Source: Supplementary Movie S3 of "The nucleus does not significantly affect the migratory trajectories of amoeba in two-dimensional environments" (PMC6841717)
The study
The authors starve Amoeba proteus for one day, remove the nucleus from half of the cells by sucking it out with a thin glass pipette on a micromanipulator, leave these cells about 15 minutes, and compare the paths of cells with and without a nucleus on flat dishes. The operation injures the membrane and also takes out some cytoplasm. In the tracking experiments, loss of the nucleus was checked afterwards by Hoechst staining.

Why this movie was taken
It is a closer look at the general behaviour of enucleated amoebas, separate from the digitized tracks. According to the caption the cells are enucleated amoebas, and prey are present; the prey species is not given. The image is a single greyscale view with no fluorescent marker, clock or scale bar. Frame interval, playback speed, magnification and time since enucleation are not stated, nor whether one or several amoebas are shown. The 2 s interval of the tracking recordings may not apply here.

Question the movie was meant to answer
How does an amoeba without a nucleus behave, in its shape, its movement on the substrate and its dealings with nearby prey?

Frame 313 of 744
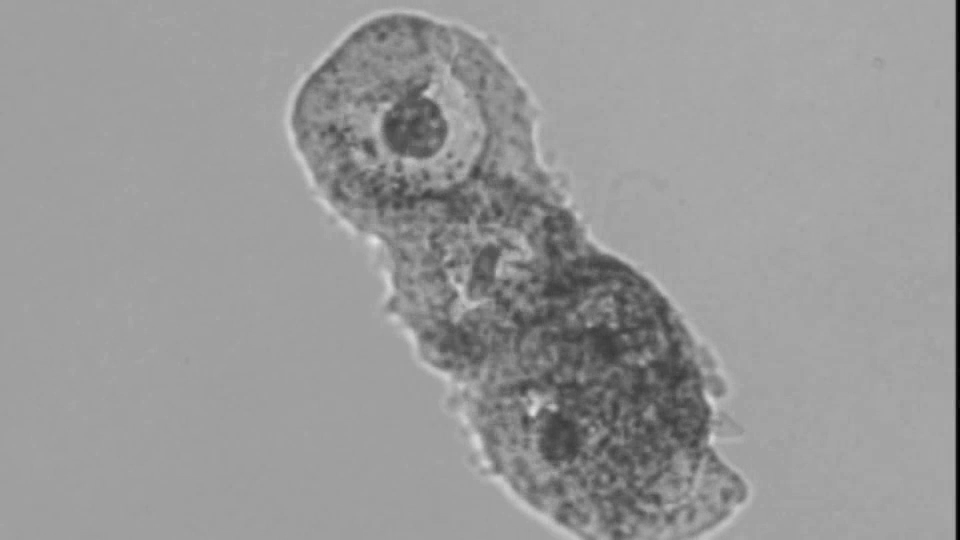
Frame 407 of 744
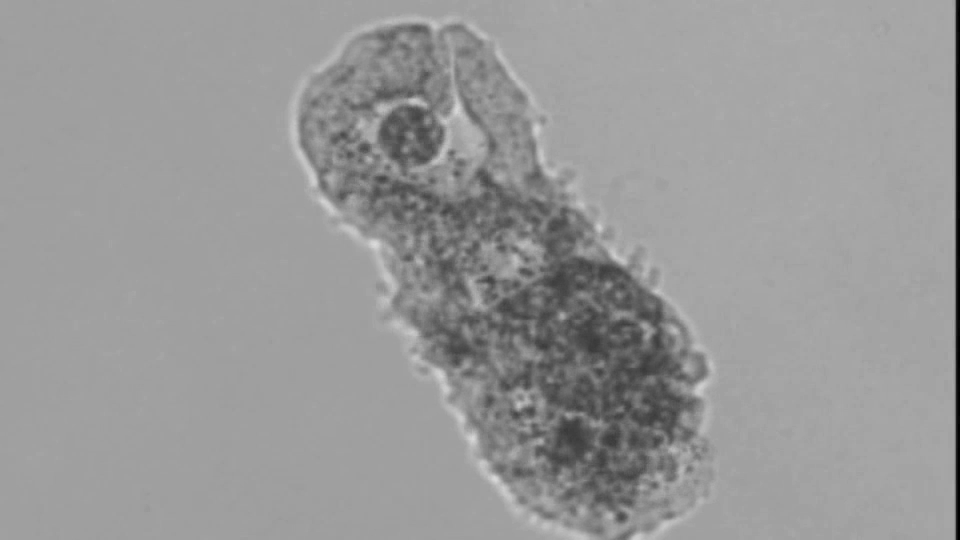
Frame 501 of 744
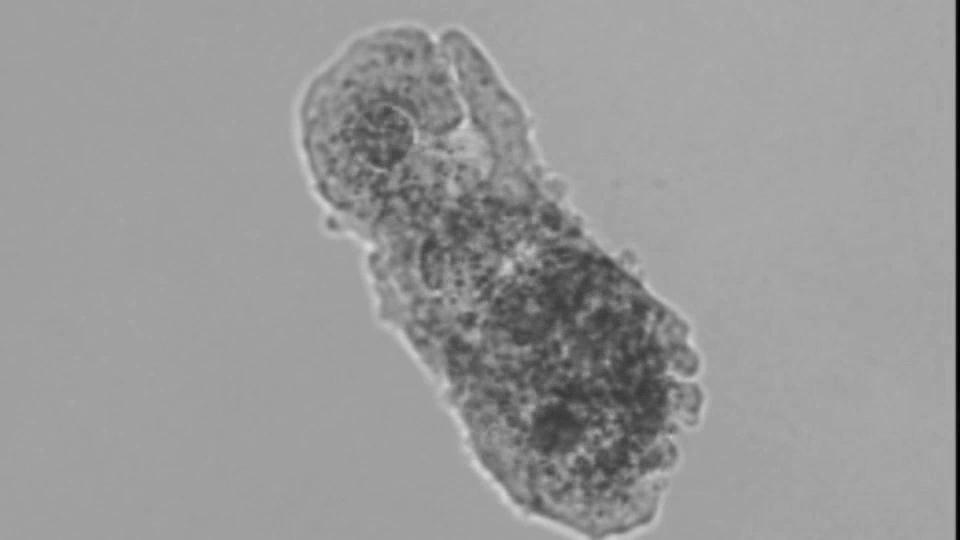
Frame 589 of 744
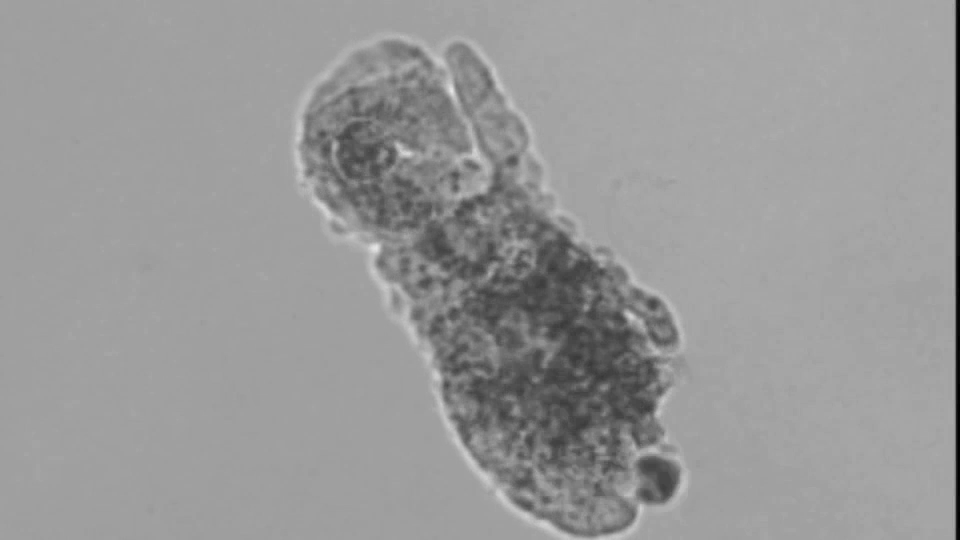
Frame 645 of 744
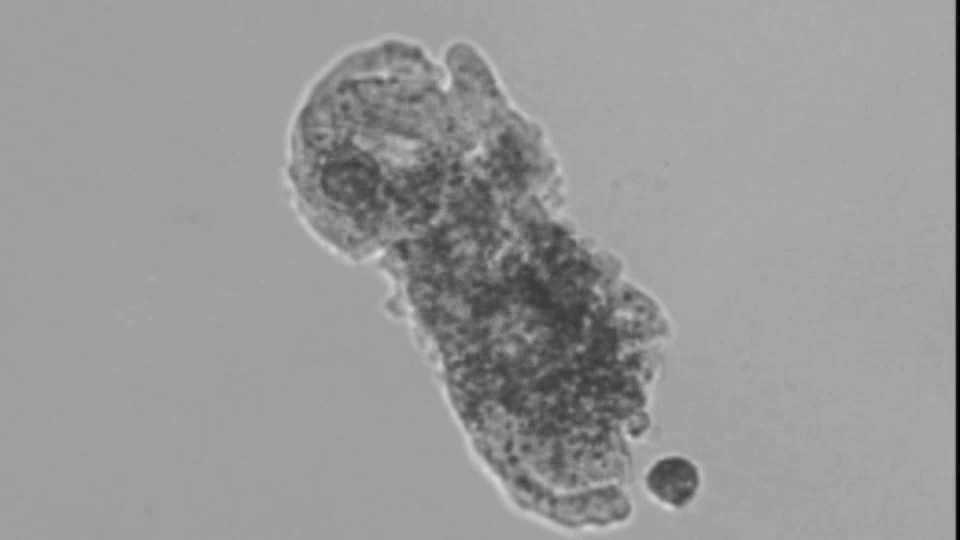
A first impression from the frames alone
The prey passes from a cup shared by two arms into one arm while the front cleft stays open. In the frames, two arms wrap the round prey (170-235) in one pale space. Around 403-446 a rounded tongue of the thicker arm comes between prey and cleft. The prey then lies deeper in that arm with its own narrow bright ring, while a separate pale wedge remains at the base of the cleft. Phagocytosis is usually described as rim closure. Here (inference) the cup seems to fail to seal along the arm-arm seam, and a second, tighter enclosure forms inside one arm. This would be a rescue route for a cup whose arms do not fuse. It could also be normal in A. proteus, or the arms may be joined above or below this focal plane. No nucleated control is shown.

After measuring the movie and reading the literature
Engulfed prey sinks inward, perhaps on a neck
In one amoeba without a nucleus, a swallowed round prey moves deep into one of two capturing arms while the gap between the arms stays visible; a faint pale link back to the gap may persist, so a second, separate swallowing is not shown, and one flat view cannot settle when the pocket closed.

Two limits come first. This is one cell, one movie and one two-arm engulfment, in a single focal plane. And my grey-level test for a link between prey and cleft failed its negative control: it is positive in 19 of 20 points over 401-629, but also in 7 of 7 over 665-737, when no link is visible.

The amoeba catches a round prey between two arms, which meet beyond it by about frame 201. From about 297 dark granules lie over the pale space around the prey, so cytoplasm already covers it above or below; the line between the arms is faint at 261-297 and returns from 309.

The first reader's geometry for frames 401-531 is largely right. A rounded tongue of the thicker arm enters between prey and cleft at about 409, and the gap between prey edge and cleft base grows from 17 px at 397 to 63 px at 529. The cleft remains visible, although an automatic straight-line measure weakens at 497-533, when it is bent. Frame differences show no cut in the window.

The claimed separation into two compartments is not established. Pale strands run from prey to wedge at 497-517, and a pale slit extends from the prey toward the cleft at 579-617. The brightest path is 143-185 grey levels over 401-521, dips to 127-132 at 533-545, recovers to 137-149 over 557-629 and falls to 116-127 later. The dip speaks for a separation and the recovery against a lasting one. Two control sets also went against the link at some points. The prey's bright rim shows no switch marking a new enclosure. After 621 the inner cleft fades, which weakens the idea of a seam that never seals, though fading is not proof of fusion.

The best explanation is one cup that deepens into a necked pocket (about 0.45). A vacuole already closed outside this plane, with an overlapping lobe, is nearly as likely (about 0.35). A second, rescuing enclosure is less likely (about 0.12) but not excluded. Nothing can be tied to the missing nucleus: the other movies are plotted tracks.

The source paper says only that cells 'phagocyted preys'; Figs 1 and 2 show no feeding. The nearest opened work is Dictyostelium drinking cups that pinch near the base and keep thin tethers (PMC7614961). What is left as new is one similar-looking event with prey, at a larger scale, so I score it low.

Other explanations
(a) The cup was already closed above or below this plane before 401, and an irregular vacuole with an overlapping lobe is then seen. For: dark granules over the pale space from about 297-325; the arm-arm line is nearly lost at 261-297 and returns from 309. Against: granules in projection do not prove fusion; the cleft later brightens. About 0.35. It could coexist with a neck inside the closed vacuole.
(b) The first reader's idea: a failed seal and a second, rescuing enclosure in one arm. For: tongue, deep prey, persistent cleft, dip at 529-545. Against: the slit at 579-617, no switch in the ring, the later fading of the cleft. Since the path test is not specific, this is not excluded. About 0.12.
(c) A real temporary pinch at 529-545 followed by reopening: fits the levels, but passing granules or lower sharpness at 541 (3.4 v about 3.9) fit as well. About 0.06.
(d) Splice or playback artefact: no sign in the window. About 0.02.
(e) An effect of losing the nucleus: untestable, 0 nucleated cells filmed feeding.

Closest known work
Nearest, opened at passages: PMC7614961, Dictyostelium drinking cups. In basal closure they 'deepen and narrow, then constrict locally before pinching off' near the base, leaving part of the cup; vesicles often stay attached by a thin tether for 10 s or more; abortive closures occur. Same: inward movement, mouth still open, thin link. Differs: micron-scale fluid cups without prey, marked membranes in 3D; flaps sealing a cup were rarely if ever seen. Left as new: at most one example of similar geometry with prey in a giant, enucleated amoeba, without proof of membrane continuity.
Abstract only: PMC7616836, stalled-wave model.
Opened at passages, nothing on cup closure found there: PMC6874821, A. proteus eating Tetrahymena; PMC12341899, enucleated A. proteus migration; PMC9986612, A. proteus membrane dynamics.
Older feeding studies of giant amoebae were not found by searches, so absence from print is not established.

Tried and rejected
Bright-path test as proof of a neck: rejected as proof, because it is also positive in 7 of 7 late points with no visible slit. Whole-ring brightness: no switch, and confounded by granules and fit. Pale-pixel and granule counts in fixed boxes: arms and prey move through them. Straight-line kymograph: misses the curved neck. Frame-difference jumps and focus: checked as artefacts.

